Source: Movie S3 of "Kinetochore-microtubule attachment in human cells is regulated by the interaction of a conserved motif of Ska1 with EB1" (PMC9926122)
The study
The authors ask how the human spindle and kinetochore protein Ska1 and the microtubule plus-end protein EB1 relate to each other, using cell imaging, biochemistry, NMR and high-speed atomic force microscopy (HS-AFM).

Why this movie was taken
Companion movies show EB1 alone and Ska1 alone; this one is from the two mixed (10 nM each). These are purified recombinant proteins on mica in buffer, with no cells and no microtubules. It is tapping-mode HS-AFM, not fluorescence: brighter orange means greater height above the mica (the matching figure uses a 4.25 nm colour scale). Known parts are EB1's globular N-terminal domains and C-terminal dimerisation region, and Ska1's N-terminal and globular C-terminal domains joined by a disordered loop; none is labelled in the frames. Single panel, 0.15 s per frame; the printed clock runs from 0.00 to 13.50 s. The figure images are 50 × 50 nm; no scale bar is visible in the frames shown.

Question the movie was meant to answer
What shapes do the molecules in the EB1 and Ska1 mixture take, and how do their parts move over time?

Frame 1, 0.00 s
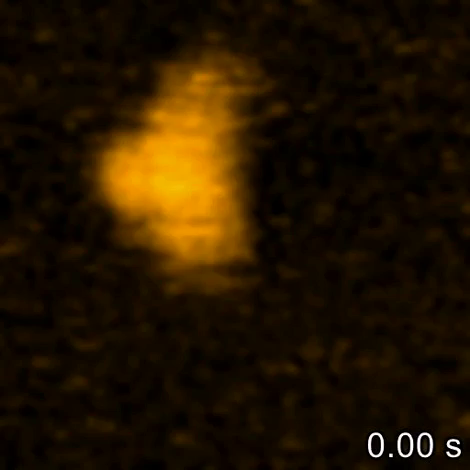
EB1 and Ska1 both work where spindle microtubules meet chromosomes. In cells, EB1 dimers bind growing microtubule ends through their N-terminal domains, while the C-terminal dimerisation region recruits partners. Ska1 normally acts within the Ska complex, helping kinetochores hold microtubules through its globular C-terminal domain. Its disordered loop should let that domain swing relative to the N-terminal part. Here the purified proteins meet without microtubules, so the experiment probes what assemblies they form by themselves and how freely the domains move.

At the start, the protein sits on the mica as one compact, asymmetric particle, with its domains packed together or too close for the tip to separate. The tallest part is a broad core with a rounded lobe on one flank, probably a folded domain pressed against it. Lower, thinner material extends from both ends of the long axis, and its ragged, streaked edges suggest segments moving while the tip scans, although tip noise could contribute. If the field matches the 50 nm figure, the particle is roughly 25 nm long, broadened by the tip. This size would allow an EB1–Ska1 complex, but one frame cannot exclude either protein alone or assign the lobe to either one.

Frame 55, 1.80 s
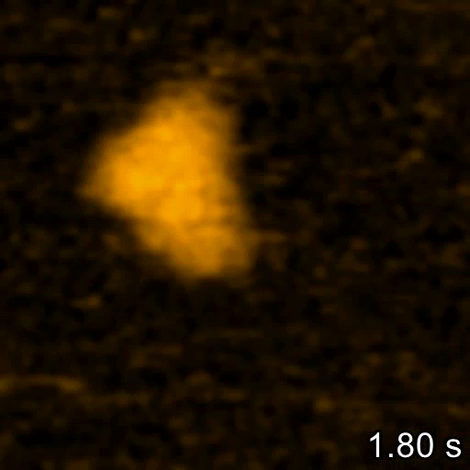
The assembly holds together while its parts jostle: for 1.8 s the protein stays one particle within about 1 nm of the same place, if the field is 50 nm, with no domain separating and staying apart. It keeps a three-cornered outline, formed by the flank lobe and the two ends, so contacts between the parts, or with the mica, outlast many scans.

Within that outline, the domains probably rock and press against each other, but their heights say little about it. From scan to scan the peak height changes by only a few per cent, so which part is tallest in any one scan is within tip noise. The exception is a small tall spot on the core at 0.60 s, gone by the next scan. The ends lengthen and shorten with no lasting trend, as linker flexibility would allow. One end stands as tall as the core at 1.50 and 1.65 s, so it probably contains a folded domain rather than only the thin segments I suggested earlier. An EB1–Ska1 complex fits, but the lobes remain unassigned.

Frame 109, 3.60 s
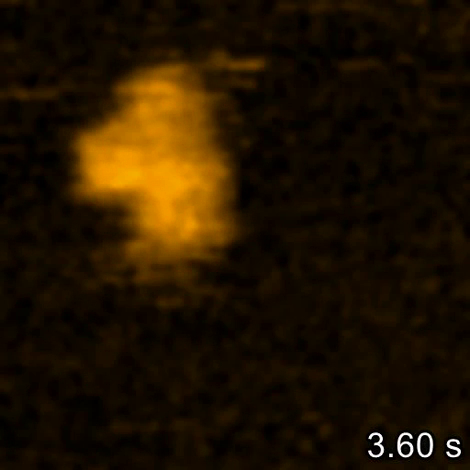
One part of the assembly probably rides up over its neighbours for a moment and then settles back, without the particle breaking apart. The core stands tall in two consecutive scans, at 2.25 and 2.40 s, beside the base of the flank lobe. It is back to its usual height by 2.55 s, with only a small rebound at 2.70 s. Two scans make this somewhat more convincing than the single-scan height changes before it. A folded domain stacking on another, on a flexible linker, would explain it. A free molecule landing briefly on top, or a tip disturbance, remains possible.

Afterwards the protein lies flatter, and the flank lobe stands out as a distinct block, with a notch separating it from one end at 3.00 and 3.60 s. The notch is shallower from 3.15 to 3.45 s, so the lobe is probably still shifting against its neighbour. Both ends repeatedly fray into streaks, suggesting looser hold on the mica there, while the lobe stays attached. None of this identifies which lobe is EB1 or Ska1.

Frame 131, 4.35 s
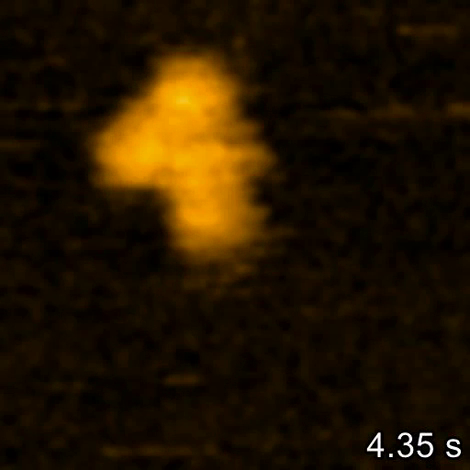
The assembly loosens from a flat, merged block into three clearer parts, probably because folded domains are pulling apart as far as their linkers allow. The end beside the notch changes first: it stands tallest at 3.90 s, with streaks reaching sideways, then settles into a lower, narrower arm by 4.20 s. The opposite end, low and diffuse until 3.90 s, rises into a rounded lobe that persists from 4.05 to 4.35 s. As it appears, the particle's summed height grows by a little under a fifth, so this domain was probably moving too fast for the tip to follow, or tucked in, before. That persistence favours a folded domain over tip noise.

The flank lobe keeps its form and its place relative to its neighbours. At 4.35 s all three parts jump sideways together by about 3.5 nm, if the field is 50 nm. Such a uniform shift is more like drift or a stage movement than the protein walking.

Three lobes do not by themselves show a complex: an EB1 dimer alone could give two N-terminal domains and a C-terminal dimerisation region. If Ska1 is bound, some of its domains must be packed against these parts or too low to resolve.

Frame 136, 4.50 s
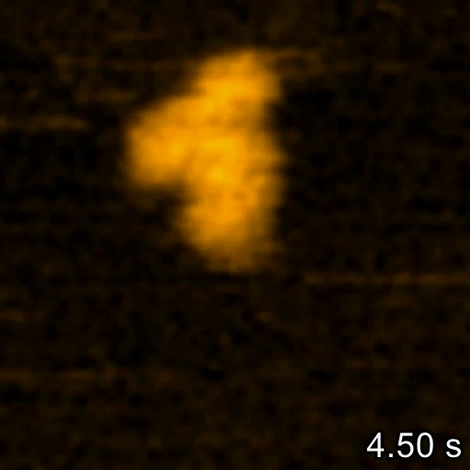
The assembly shifts sideways again, and most of this is probably the image moving during the scan rather than the protein moving itself. All three parts go the same way as at 4.35 s, by about 3 nm on average if the field is 50 nm. This time, however, the shift falls off smoothly along the particle, from about 4.4 nm at the end that was tallest at 4.35 s, through 3 nm at the flank lobe, to 1.5 nm at the opposite end. The parts are scanned line by line, so drift or a stage movement partway through one scan would shear the particle in just this way. The change in outline is therefore poor evidence that one end pivots on a linker, although a small real swing could be hidden in it.

The flank lobe keeps its shape and all three lobes stay connected, so the opened form survives a second scan-to-scan jump. The tallest point returns to the core, a one-scan change I would not interpret. The lobes remain unassigned.

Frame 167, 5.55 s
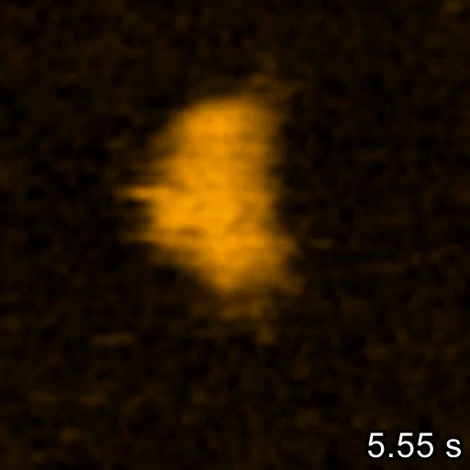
The flank lobe, the most clearly formed part so far, swings in against the core and the end across the notch, opens briefly and closes again. Lobe and notch stay sharp through 4.80 s. At 4.95 s only a thin spike projects there, probably because the lobe moved while the tip was scanning it. By 5.10 s a blunt lobe is back and the notch is largely filled, as it is at 5.25 s. At 5.40 s a step about 4 nm deep, if the field is 50 nm, separates the lobe from that end again, and at 5.55 s frayed material fills it. This in-and-out movement favours a folded domain on a flexible linker that packs only weakly, although the tip could also have pushed it.

The whole particle moves too, but probably with the image. By 4.65 s the sideways shift ends and the end that lagged has caught up by about 3 nm, which restores the earlier outline and supports shear over bending. The faint texture of the mica also seems displaced by a similar distance, though this match is weak. From 5.10 s the particle then shifts about 6 nm along its long axis, by sliding or by more drift. The domains remain unassigned.

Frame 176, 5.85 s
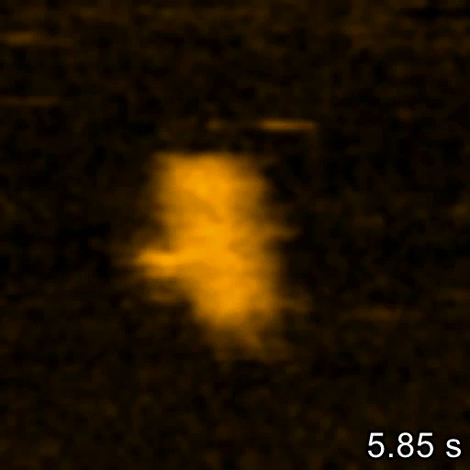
The assembly travels along its long axis without coming apart, but the frames cannot show that it slides on the mica rather than being carried by drift or a stage movement. Over 0.3 s the particle moves about 5 nm, if the field is 50 nm, continuing the shift that began after 5.10 s. Its parts move unevenly: the trailing end moves in by more than 3 nm by 5.70 s while the leading end advances about 1 nm, and by 5.85 s the leading end has extended again. Flexible linkers could let the parts catch up in turn, but a movement that starts and stops partway through a scan would also shorten and lengthen the particle. The trailing end's abrupt edge at 5.85 s, parallel to the scan lines, suggests such a mid-scan jump.

The flank lobe is still blunt at 5.70 s, then shows as a narrow projection with a frayed edge at 5.85 s. As at 4.95 s, the domain probably moved under the tip; one scan cannot show that it has unpacked again. EB1 and Ska1 remain unassigned.

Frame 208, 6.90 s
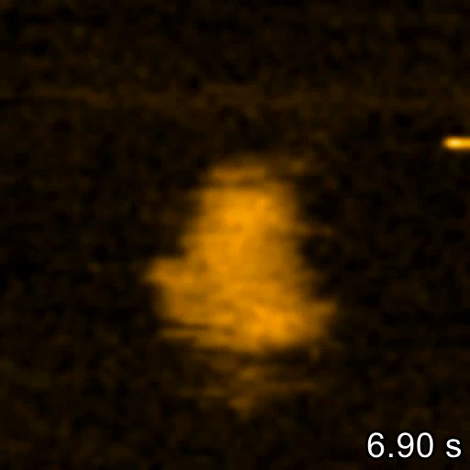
The assembly rearranges from a core with a side lobe into a flatter, broad-based triangle, probably because the flank domain swings along the particle and spreads out beside the end across the notch. The lobe is only a narrow peg until 6.00 s, then a full, rounded block at 6.15 and 6.30 s, which supports a mobile folded domain that the tip had caught only partly. At 6.45 s it sits nearer that end, and by 6.60 s the gap between them has filled. The arrangement persists through 6.90 s, when frayed edges make the base nearly twice as wide as at 5.85 s.

The flank material now stands lower than the compact lobe did, so the domain may have settled onto the mica; motion during scanning could also blur it. Faint material beyond the base at 6.90 s may be a flexible segment. Meanwhile the lengthwise shift stops at 6.00 s, after about 14 nm in all if the field is 50 nm, and the particle jumps nearly 3 nm sideways at 6.90 s. Neither goes with the change of shape, so they are probably image shifts. The repacking shows that the lobe can pair with different neighbours, but not whether it belongs to EB1 or Ska1.

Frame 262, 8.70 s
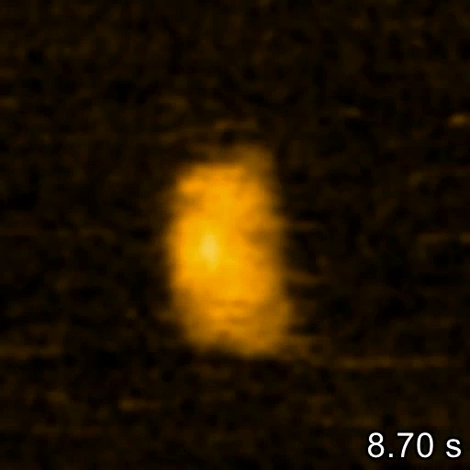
The assembly packs into a compact rod, probably because the spread flank domain folds back against, and partly over, the core. At 7.20 s the flank is still wide but frayed into streaks, as if moving under the tip. By 7.50 s only a short peg remains beside the base, and by 7.80 s it has merged with the core. If the field is 50 nm, the particle narrows from about 16 to 12 nm, with little lasting change in length.

The core gains height as the particle narrows, with its tallest part toward the former flank side at 8.10 and 8.70 s but less marked at 8.40 s. The particle's summed height stays level within a few per cent through the change, which favours repacking over loss of a domain. A low lobe opposite the flank at 8.10 s and low material beyond the base at 8.40 s may be one loosely tethered segment, withdrawn by 8.70 s. The spread triangle was therefore brief, which weakens my idea that the flank domain had settled onto the mica. The faint mica texture is now displaced about 13 nm from where it lay near 5 s, as the particle is, so the long shift before this interval was probably drift or a stage movement, not sliding.

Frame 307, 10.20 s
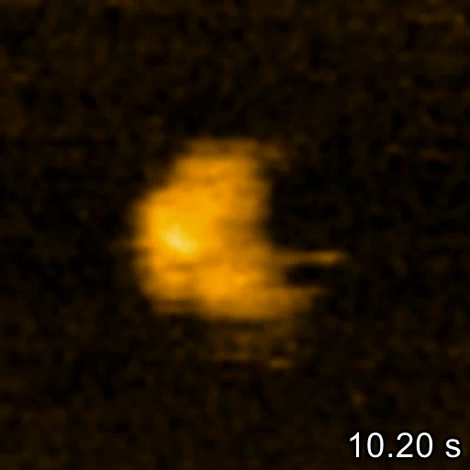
The compact rod reopens as one tall, rounded domain pushes out from the former flank side, while the rest of the assembly bends around it. The domain bulges by 8.85 s and stays the tallest part through 9.90 s, although it dips at 9.00 and 9.45 s, with a notch separating it from one end at 9.45 and 9.90 s. Lasting about a second, it is the most convincing folded domain so far. The particle's summed height rises only about 5% from its value in the rod and its area does not grow, so the domain was probably already in the assembly. Repacking, with one domain stacked on another, explains it better than a second molecule binding there.

The lower body curves into a chevron by 9.60 s, its two ends angled away from the tall domain, as flexible joints would allow. By 10.20 s the domain is lower and the notch has filled, so the parts are probably closing up again. The end beside the notch frays, with thin streaks and faint material beyond it, probably a mobile segment caught by the tip. Either EB1 or Ska1 could supply the tall domain.

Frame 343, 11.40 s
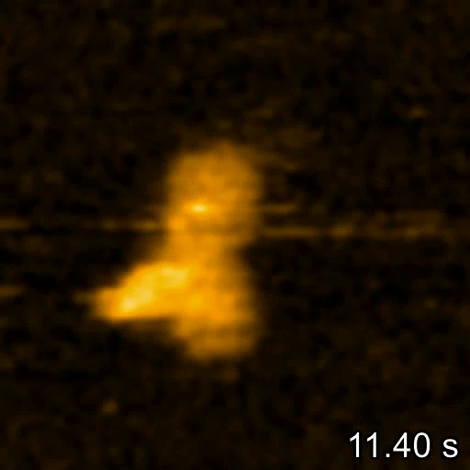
The assembly straightens and then opens into its clearest three-part form so far, probably because the tall domain swings out on a linker while the two end lobes stay joined. Through 10.50 s the body keeps its chevron, with the end below the tall domain angled away. By 10.80 s that end has swung back into line, and the tall domain stands highest where it overlaps the core, a one-scan height change that stacking or tip noise could explain.

From 10.95 s the domain projects again, and by 11.40 s it forms an elongated arm beside the realigned end, while a waist divides the body into two rounded lobes. The arm's blunt lower edge follows the scan lines, so movement under the tip may exaggerate its shape. My inference of closing up at 10.20 s did not hold. The waist favours two folded regions joined flexibly, but EB1 and Ska1 remain unassigned.

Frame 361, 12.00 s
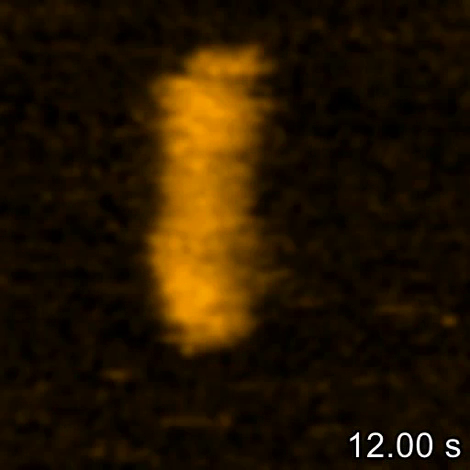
The assembly turns from a stacked, three-part particle into a long, flat rod, probably because a mobile part crosses the body and then lines up beyond one end. At 11.55 s the tall arm draws in against the body. By 11.70 s it is gone, and a frayed block of body height lies on the opposite side, joined by thin bridges. The block then lies beside the end farther from the arm's old site at 11.85 s and is in line with it by 12.00 s. If the field is 50 nm, the particle lengthens from about 22 to 32 nm.

The even, lower height supports stacking as the source of the arm's height. The particle covers roughly a quarter more mica, yet its summed height rises only about a tenth, so the same material has probably spread out rather than a new molecule being added. The block moves some 9–14 nm per scan, which a tether of 7 nm or so rooted in the body between its positions could allow. Ska1's loop of about 40 residues (PMC3923297) should span about 8 nm on mica by a published HS-AFM rule (PMC9776203), and EB1's flexible linker of about 70 residues (PMC3765442) still more, so reach does not choose between them. An exchange of molecules between scans, or displacement by the tip, remains possible, since a strong scan-line spike crosses the arm at 11.55 s.

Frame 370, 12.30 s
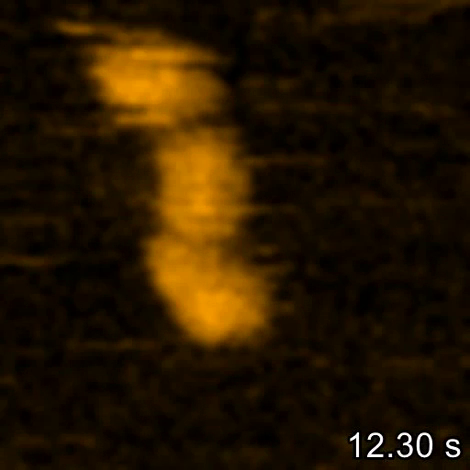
The rod unfolds into a chain of three parts, probably because the newly arrived end block swings out on a flexible linker while the rest of the assembly stays put. At 12.15 s that end rises into a rounded cap, the tallest part of the particle, as if two domains were briefly stacked. The cap's lower edge is cut off along a scan line, so its height may be exaggerated.

By 12.30 s the block is lower and has moved about 7 nm sideways, if the field is 50 nm. Uniform drift cannot explain this, because the middle part barely moves. Only a low, narrow bridge now joins the block to the middle, and a waist marks off the opposite end, which is taller and leans the other way. Folded domains joined by disordered segments would fit, but this need not be Ska1's loop. In a companion movie of one protein alone, probably EB1, a particle also opens into a three-part chain whose end lobe comes away from a two-lobed body and rejoins it. Here the block's streaked edges suggest movement under the tip, and it could still be a separate molecule in loose contact. EB1 and Ska1 remain unassigned.

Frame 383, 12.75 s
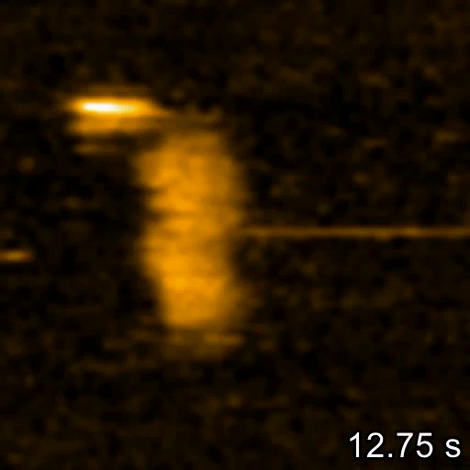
The end block swings back and forth beside a steadier two-lobed body, probably as a folded domain on a flexible tether. At 12.45 s it still stands off to one side as a rounded lobe with only a low bridge to the middle part, so the three-part chain lasts more than one scan. By 12.60 s it is a thin, frayed cap over the body's end, and by 12.75 s it is out on the original side again, about 10 nm away if the field is 50 nm.

Returning to the same end of the body twice favours a tether over my alternative of a separate, loosely held molecule, though exchange between scans remains possible. The tip now catches the block on only a few scan lines, so it is probably moving faster or lifting off the mica, and its extreme height at 12.75 s is more likely a tip disturbance than stacking. Meanwhile the leaning opposite end straightens and the waist softens, with little change in body length. EB1 and Ska1 remain unassigned.

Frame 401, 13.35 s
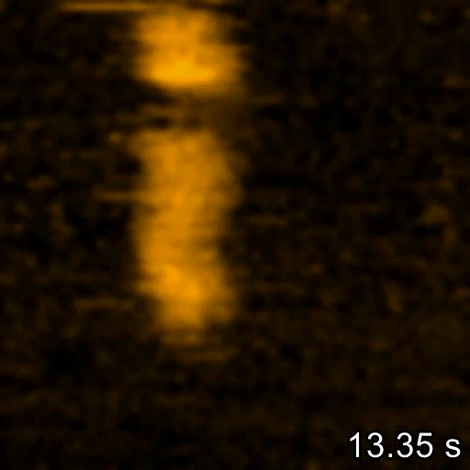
The end block keeps swinging around the same end of the body, coming close and stretching away, as a folded domain would on an extensible disordered tether. At 12.90 s it is a thin cap well beyond the end, about 6 nm away if the field is 50 nm, although the tip catches only part of it and may exaggerate the gap. At 13.05 s it is a small block with a low bridge. By 13.20 s it is a full lobe joined to the body at a side-leaning angle, and by 13.35 s it is back in line as a rounded domain, with a gap of about 4.5 nm. The gap holds material well above the mica background but far lower than the lobes, as a thin link would.

Because the tip captures the whole lobe again, its fast or lifted state at 12.75 s was brief. The body stays near 22 nm long, so it is not visibly giving up material. Ska1's loop could form such a link, but so could EB1's longer disordered linker (about 70 residues, PMC3765442), and a detaching or neighbouring molecule remains possible.

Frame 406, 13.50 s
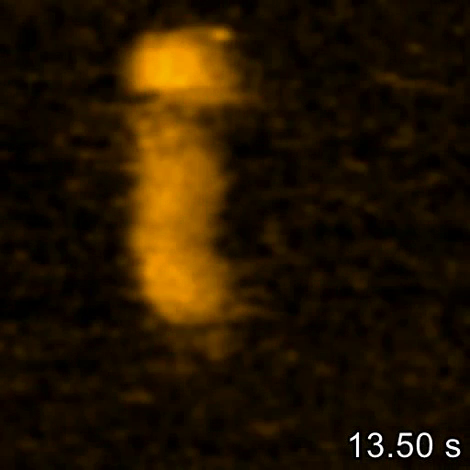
The end block and the body draw back together, so the wide separation at 13.35 s was not the start of a departure. If the field is 50 nm, the gap shrinks from about 4.5 nm to about 2 nm. The block does most of the moving: it comes about 1.7 nm toward the body as a unit, while the body shifts less than 1 nm, mostly sideways. The body's near end also tapers into low, patchy material that reaches the block. A recoiling disordered tether would explain this, although the block's straight near edge follows the scan lines, so movement under the tip may distort the junction.

The movie thus ends with a tall, compact domain flexibly joined to a longer, slightly curved body. Repeated return favours a tethered part over a passing molecule, and the changing shapes fit folded domains on disordered linkers. An EB1–Ska1 complex remains plausible, but the unlabelled frames cannot show which protein supplies each part.

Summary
EB1 and Ska1 combine folded domains with flexible segments, so an assembly of them can change shape while staying connected. Here one particle, plausibly such a complex, holds together on mica while its parts move. From 0 to 3.60 s it is compact and three-cornered. By 4.35–4.80 s it loosens into three lobes, and the flank lobe then swings in and out against the core before standing clear again at 6.15 s. The particle spreads into a triangle by 6.60–6.90 s and packs into a rod by 7.80–8.70 s. A tall domain then pushes out (8.85–9.90 s) and forms an arm by 11.40 s. Its summed height changes little between the triangle, the rod and the tall-domain form, which favours repacking over gain or loss of a molecule.

Between 11.55 and 12.00 s the arm disappears and a block appears beyond one end, giving a flat rod about 32 nm long if the field is 50 nm. The block swings around that end until 13.50 s, separating by about 4–6 nm at 12.90 and 13.35 s and returning. Folded domains on disordered tethers explain this best, although the tip or molecular exchange may contribute. The large shifts of the whole particle at 4.35–4.65 and 5.10–6.00 s are probably mostly drift or stage movement, because the faint mica texture seems to move with it.

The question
The movie answers this partly. It shows the shapes well: a compact three-cornered particle (0.00 s), three lobes (4.50 s), a short rod (8.70 s), a long rod (12.00 s) and a tall domain beside a longer, slightly curved body (13.50 s). Parts move by several nanometres between 0.15 s scans, and some arrangements recur, so the assembly looks flexible rather than stepping through a fixed sequence.

It does not show which protein supplies each part, how many molecules are present, or directly that EB1 binds Ska1, although purified EB1 and Ska1 do bind through EB1's C-terminal region in other work (PMC4894954). Shape alone does not settle it. A companion movie of one protein, probably EB1, shows three-lobed, compact and chain-like forms with an end lobe that comes away and returns. In the other companion, probably Ska1 alone, two globules are joined by a thin, variable link.

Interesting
First, the end block leaves and returns to the same end of the body, which stays about 22 nm long from 12.90 s. This could mean one hinge beside a more stable core, letting a domain search for a partner while held nearby. I am moderately confident in the tether, less in its identity: Ska1's loop has about 40 residues (PMC3923297) and EB1's linker about 70 (PMC3765442), so both are long enough. Shortening each in turn should show which one restricts the swing.

Second, the assembly goes from compact to extended at 11.55–12.00 s and has not repacked by 13.50 s. Its summed height rises only about a tenth, so domain contacts have probably broken within the same particle, but a molecule could have been exchanged or the tip could have pulled it open. Confidence is low. Many particles should be scored at different tip forces, with salt varied to test charge-based contacts. EB1's N-terminal and C-terminal domains can bind each other (PMC6023887), so EB1 alone needs the same test.

Third, the flank lobe seems to pair with different neighbours (5.10–6.90 s), suggesting several weak contacts rather than one fixed interface. Confidence is low to moderate, since the lobes cannot be tracked unambiguously. Tagging one protein with a bulky domain and mutating NMR-mapped contact residues would test this.

